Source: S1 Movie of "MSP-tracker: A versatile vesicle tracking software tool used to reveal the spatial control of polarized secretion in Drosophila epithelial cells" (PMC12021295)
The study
The authors use the RUSH system in Drosophila ovarian follicle cells to hold a tagged protein in the endoplasmic reticulum (ER), release it with biotin and follow it. They also develop vesicle-tracking software.

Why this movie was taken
It is part of the basic time course for one cargo, the transmembrane protein Cadherin 99c (Cad99c). Live follicle cells of a stage 9 egg chamber (early stage 9 in the caption) are seen in cross-section, in a single greyscale channel and one panel. The signal is SBP-Halo-Cad99c bound to a fluorescent Halo dye; a streptavidin-KDEL hook holds it in the ER until biotin is added. No mutation or inhibitor is mentioned. The movie opens with a title card. The printed clock is minutes after biotin addition; the last frame reads 30 min. The card says one frame every 10 s and dye Halo-JF646, whereas the caption says every 5 min and Halo-OregonGreen; this mismatch is unresolved. No scale is given.

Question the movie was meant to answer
Where in the follicle cells is labelled Cad99c at different times after biotin, and how does its distribution change?

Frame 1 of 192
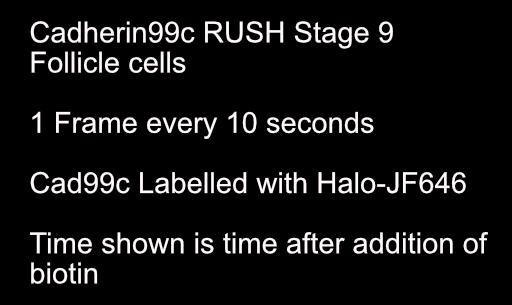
Stage 9 follicle cells form a one-cell-thick epithelium around the germline, with apical surfaces facing inward to the oocyte or nurse cells and basal surfaces resting on the outer basement membrane. Cad99c, a protocadherin related to vertebrate PCDH15, is known from other work to reside in the apical microvilli and promote their growth, and these cells later secrete eggshell material from that same surface. Newly made Cad99c would normally leave the ER at exit sites in COPII carriers, pass through Golgi stacks that in *Drosophila* are scattered through the cytoplasm rather than gathered in one ribbon, and reach the plasma membrane in post-Golgi carriers, many probably moving along microtubules whose minus ends lie mostly apically.

Here the streptavidin-KDEL hook holds SBP-Halo-Cad99c in the ER. Biotin takes over the streptavidin sites and frees the cargo as a roughly synchronous wave, so the Halo signal can show when Cad99c leaves the ER, where it collects, and whether it goes straight to the apical membrane or visits other surfaces first.

No cells are visible yet: this is the title card, which says only that times count from biotin addition. The retained, ER-wide starting state is therefore an expectation for the first images to test.

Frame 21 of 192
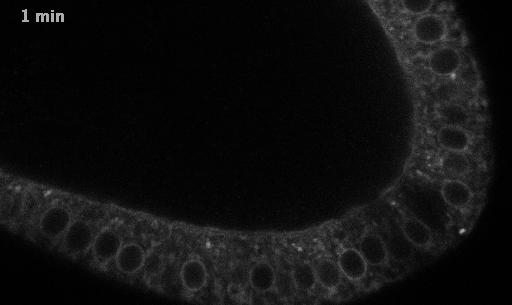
At 1 min after biotin, the follicle cells still hold most of their Cad99c in the ER, which supports the expected starting state. The Halo signal rings the nuclei, because the nuclear envelope is continuous with the ER, and forms a mesh through the cytoplasm from apical to basal, while nuclear interiors stay dark. Biotin must still enter the tissue and displace the cargo from the streptavidin hook, so little bulk export is expected yet.

A thin, faint line marks the apical border facing the germline, probably the oocyte here. It may be apical ER, or a little Cad99c that escaped the hook before biotin. The few bright puncta, many on the apical side of the nuclei, could be exit sites or Golgi receiving early cargo, leaked protein in endosomes or lysosomes, or dye aggregates; this frame alone cannot separate these. The germline is dark, consistent with expression restricted to follicle cells, and a few cells near the curved end are dimmer, probably from uneven expression.

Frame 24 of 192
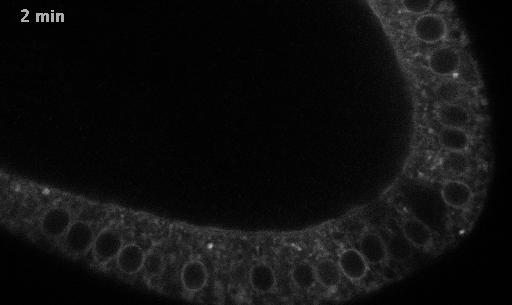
By 2 min after biotin the follicle cells have not visibly begun bulk export: Cad99c still fills the ER, with nuclear rims and cytoplasmic mesh about as strong as before and no gain at the apical border. Either biotin has yet to free enough cargo, or freed Cad99c is still diffusing in the ER membrane toward exit sites; this signal cannot tell hooked from unhooked protein.

Most of the brighter puncta persist in the same cells, including the cluster on the apical side of the nuclei near the curved end, and shift only slightly. Since they have not multiplied, they are more likely compartments already labelled at 1 min, or dye aggregates, than the start of a synchronous export wave. One punctum near the apex of a dim cell drifts a little basally and fades, which could be real movement or departure from the focal plane.

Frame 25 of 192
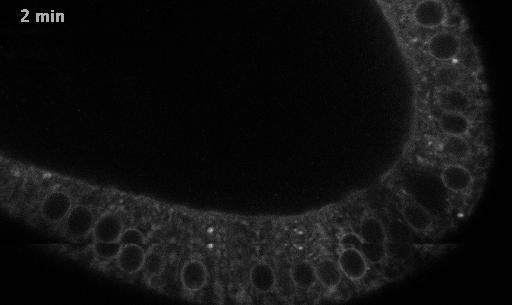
The follicle cells have not visibly moved Cad99c onward: it still outlines the nuclei and fills the ER mesh with similar strength on both sides of them, and the apical border has not brightened. The persistent puncta also remain in the same cells, so this short interval shows no sign of a release wave leaving the ER.

The apparently divided or stacked nuclei are not dividing, and the bright puncta on their apical side have not doubled. Everything apical of a straight seam that cuts across many cells is displaced by the same amount, so one strip of tissue appears twice. A jump of the sample or field during the scan probably caused this, and the epithelium has not suddenly thickened. Counts of nuclei or puncta near the seam, and the gap between nuclei and apical surface there, are therefore unreliable in this frame.

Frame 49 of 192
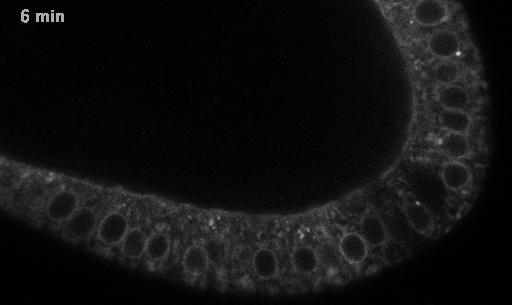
At 6 min after biotin, the follicle cells still hold most of their Cad99c in the ER: nuclear rims and cytoplasmic mesh remain clear, and the apical border has not convincingly brightened. If export has begun, it is still small compared with the ER pool, and little cargo seems to have reached the apical surface.

The main hint of change lies between the nuclei and the apical membrane. In the middle of the epithelium, one compact spot has become a small cluster from about 5 min, and a neighbouring group has also become more prominent. Cad99c may be starting to collect at exit sites and their paired Golgi stacks, but existing compartments moving or coming into focus could look the same; several nuclei also change in size or sharpness, so the focal plane has shifted slightly. The bright spot basal to a nucleus in one cell persists without spreading, more like an aggregate or old compartment than released cargo.

The nuclei again form a single row, supporting the scan-jump explanation.

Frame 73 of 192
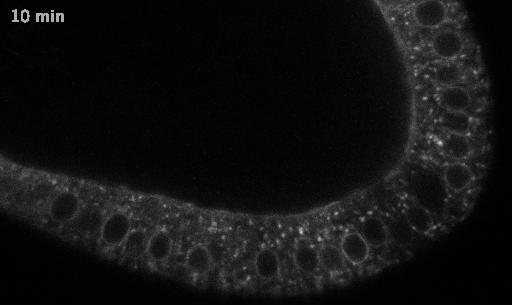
The follicle cells have now begun exporting Cad99c from the ER in a broad wave. New puncta become clear at about 7-8 min and multiply through 10 min in nearly all cells, including the dim ones, while the ER mesh between them looks patchier. Along the flattest stretch they start later, at about 9-10 min, and are still about half as dense. This spread is too widespread for a focus shift and supports the earlier hint of cargo collecting. The puncta are probably ER exit sites with their paired Golgi stacks, scattered as expected in *Drosophila*; without markers, exit sites, Golgi and transport carriers cannot be separated.

Most puncta lie between nuclei and apical membrane, but some form beside and basal to nuclei, so export is not confined to the apical ER. Nuclear rims remain labelled, so much cargo is still in the ER. Around the curved end the apical border has gained roughly a tenth since 6 min, starting at about 9 min, with no matching rise just beneath it; elsewhere it has barely changed. A little cargo may already be arriving there, although a slight focus change could contribute.

The bright spot beside one nucleus vanished soon after 6 min, weakening my reading of it as a persistent aggregate; it may have moved or left focus.

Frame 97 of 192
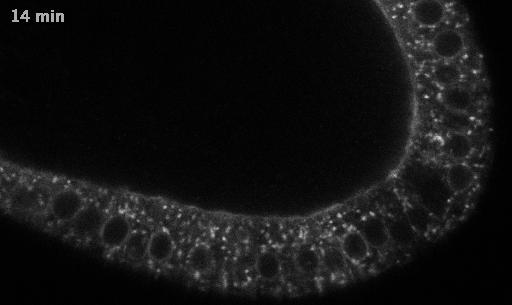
Cad99c keeps concentrating in the puncta, and more cargo is probably reaching the cell surface. From 10 to 14 min the puncta brighten and stand out throughout the epithelium, including the flattest stretch where they had been sparse, as expected if cargo enters exit sites and Golgi faster than it leaves them. Many nuclear rims fade slightly, but the haze between puncta does not measurably fall, so the ER is far from empty; blur from the crowded puncta could hide some loss. Puncta remain on both sides of the nuclei but are densest apically.

The apical border around the curved end brightens steadily, to about 60% above its 6 min level, while the cytoplasm just beneath changes far less. Mid-epithelium begins to follow at about 13 min, and the flattest stretch has not changed. This supports early delivery at the curved end. Thin lines also emerge between some cells, beside the dark, probably non-expressing area and as short streaks near the base. These could be lateral membranes receiving Cad99c, so an apical-only route is not yet established; aligned puncta or ER along cell edges could look similar.

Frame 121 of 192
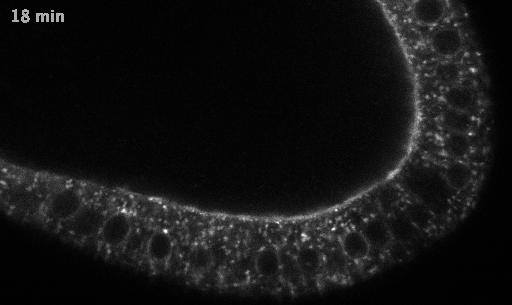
The follicle cells are now delivering Cad99c to their apical surface in quantity. From 14 to 18 min the apical border brightens by about half around the curved end and even more steeply in mid-epithelium, forming a nearly continuous band everywhere except the flattest stretch, which has hardly changed. This gradual, widespread gain makes a focus change an unlikely cause and supports the earlier suggestion of first arrivals at the curved end. The cargo is probably entering the apical membrane and its microvilli, which are too fine to resolve here.

Inside the cells, the puncta are brightest at about 16 min and have dimmed only slightly by 18 min, several of the remaining ones lying just beneath the apical membrane; nuclear rims also fade a little further. Golgi stacks are probably now passing cargo on to post-Golgi carriers about as fast as the ER refills them. Many puncta remain, including basal ones, so transport is far from complete.

The thin lines between cells have not strengthened along with the apical band. That weakens the case for a large lateral pool, but brief passage through lateral membranes remains possible.

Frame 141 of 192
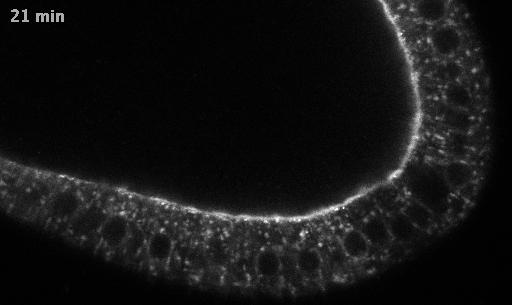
The follicle cells are shifting the balance of Cad99c from internal compartments to the apical surface. From 18 to 21 min the apical band gains about a third and comes to outshine most puncta, and from about 19 min it begins to strengthen along the flattest stretch, which had lagged behind the curved end. Over the same interval the puncta and the haze around the nuclei dim by only a few percent, and nuclear rims become fainter. Cargo is probably moving on from Golgi stacks to the membrane, but the visible internal loss is too small to account for the apical gain. Total signal in the section is still rising, so bleaching does not dominate, and newly made cargo, continued dye binding or a non-linear display may add to the band.

Small puncta stud the inner edge of the band, probably post-Golgi carriers close to fusion, although apical recycling endosomes would look the same; in other work on these cells, Cad99c reaches the apical membrane through Rab11 endosomes (PMC4958304). A bright cluster apical to the nuclei in mid-epithelium stays in place, consistent with a Golgi stack still holding cargo.

Short lines persist between some cells and near their bases without growing as the apical band does, so net accumulation remains strongly apical.

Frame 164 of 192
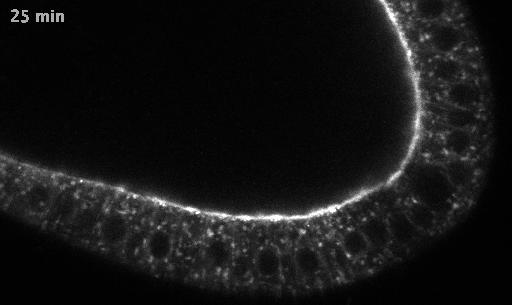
The follicle cells continue to load Cad99c into their apical surface, and it is now clearly the brightest pool in the epithelium. From 21 to 25 min the apical band gains about a quarter and becomes more continuous, most strongly in mid-epithelium, while the flattest stretch farthest from the curved end still lags. Around the curved end, where delivery began, the gain has slowed sharply from about 23 min although the band there is below the display maximum. Supply and removal by endocytosis may be nearing balance there, while net delivery still dominates elsewhere. The band also looks slightly thicker, which may reflect cargo spreading into microvilli, though brightness alone can make an unresolved layer look wider.

Puncta remain on both sides of the nuclei and the internal signal falls by only a few percent, so a large internal pool persists. The mid-epithelial cluster becomes more compact after about 24 min but is still bright, consistent with a Golgi stack that keeps receiving cargo.

Thin lines between neighbouring cells become easier to follow from about 24 min, some running from near the apical band past the nuclei. They could be a lateral membrane pool, through direct delivery or incomplete sorting, though aligned puncta or a small focus shift could contribute.

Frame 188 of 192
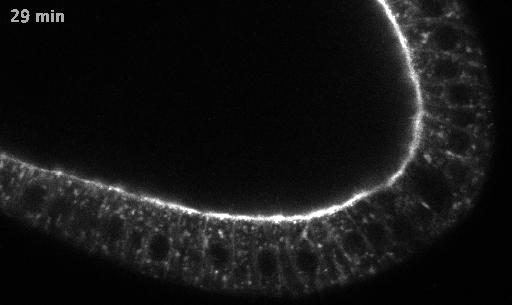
The follicle cells are still adding Cad99c to parts of the apical surface, but the rapid phase of the wave is over. From 25 to 29 min the flat stretch that lagged gains most, by almost a fifth, so the band becomes more even, though it remains dimmer there. Around the curved end the band holds nearly steady below the display maximum, so the levelling-off is probably real in those cells: delivery may be slowing or matched by endocytosis. In mid-epithelium many band pixels reach the display maximum, so a plateau there could not be told from continued gain.

The internal pool changes little. Puncta dim by only a few percent, their density holds, and the mid-epithelial cluster fluctuates but stays bright; most nuclear rims are faint. Many small puncta on both sides of the nuclei may be late Golgi cargo, carriers or, by now, endosomes with internalised Cad99c.

The thin lines between neighbouring cells persist, and several now reach from near the apical band past the nuclei. They probably mark a small lateral membrane pool, although a slight focus change could also reveal them. Net accumulation remains strongly apical.

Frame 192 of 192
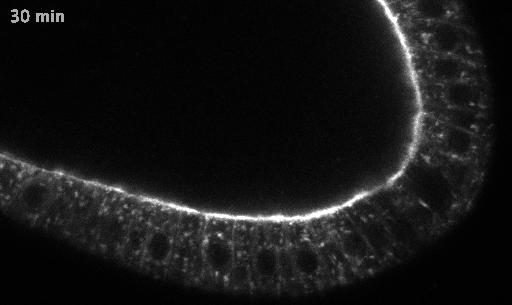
Over this last interval of less than a minute, the follicle cells do not visibly change the distribution of Cad99c. The apical band stays by far the brightest pool, still dimmer along the flat stretch, while small puncta remain on both sides of the nuclei. Individual puncta shift or change shape, but show no consistent net direction at this sampling. At least one thin line between mid-epithelial cells stays continuous from near the band past the nuclei, which favours a small lateral membrane pool over a chance row of puncta; other lines come and go with focus.

Across the movie, Cad99c fills the ER until about 6 min, gathers in probable exit sites and Golgi from 7-8 min, begins to reach the apical border at about 9-10 min around the curved end, 13-14 min in mid-epithelium and 19 min along the flattest stretch, and is brightest at the apical surface from about 21 min. Roughly half the signal in the section is still inside the cells, so transport is unfinished at 30 min, and the remaining puncta could be outbound or endocytosed cargo.

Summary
Follicle cells held Cad99c in the ER on a streptavidin-KDEL hook until biotin freed it, and the Halo signal then followed the cargo through the secretory pathway. At 1-2 min Cad99c ringed the nuclei and filled the cytoplasmic mesh, and it stayed mostly there until about 6 min, probably while biotin entered and freed cargo found exit sites. From 7-8 min puncta multiplied on both sides of the nuclei, most densely apically, and were brightest at about 16 min. They are probably ER exit sites with their paired Golgi stacks: no marker shows this here, but in the study's marker movies Cad99c puncta lie beside or over Sec16, GMAP and Golgin245. Cad99c began to reach the apical border at about 9-10 min around the curved end, 13-14 min in mid-epithelium and 19 min along the flattest stretch. The band outshone most puncta by 21 min and had nearly levelled off at the curved end by about 23 min. Nuclear rims faded gradually, but internal signal fell only about a tenth from its peak. At 30 min small puncta and thin lines between cells remained, so transport was unfinished or some cargo was already being endocytosed.

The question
Cad99c moves from an ER-wide distribution to scattered puncta and then concentrates most strongly at the apical surface. The movie answers this clearly for the overall sequence: ER at 2 min (frame 25), puncta at 10-14 min (frames 73 and 97), a strong apical band with remaining puncta at 21 min (frame 141), and the brightest signal apically at 30 min (frame 192), with roughly half the signal still inside the cells. It answers only partly which compartments the puncta are and which route cargo takes, because it carries no exit-site, Golgi, endosome or membrane markers. It also does not give a closed balance: total signal in the section rises by nearly half, so new cargo, further dye binding or a non-linear display must add to simple transfer. Apical loading seems to level off at the curved end, continues along the flat stretch, and cannot be judged in mid-epithelium, where many band pixels reach the display maximum.

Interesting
1. Puncta form basal to the nuclei as well as apically, yet Cad99c accumulates apically. Basal Golgi stacks may therefore also send cargo to the apical surface; other work implicates Rab11 endosomes, Dynein and polarised microtubules in apical Cad99c delivery (PMC4958304). The distribution is clear, the route from basal stacks a guess. Photoactivating cargo in basal puncta, with a Golgi marker, and tracking it would test this.

2. The apical band starts to brighten about 10 min earlier around the curved end than along the flattest stretch. Starting ER signal is similar in the two regions, and puncta lag by only about 2-3 min, so most of the delay lies after cargo has gathered in puncta. Microtubule organisation or carrier delivery may differ, or the optical section may cut the surface differently. The lag is fairly certain, its cause unknown. Three-dimensional imaging of several egg chambers would help.

3. Thin lines between cells become easier to follow from about 24 min. They are probably a small lateral pool, from direct delivery, incomplete sorting or spread from the apical membrane; in the study's face-on marker movies Cad99c also outlines lateral cell borders at 20-29 min. Focus may still affect how many are seen. Confidence is moderate to good. A lateral membrane marker, surface-only Halo labelling and an endocytosis block would test their origin.

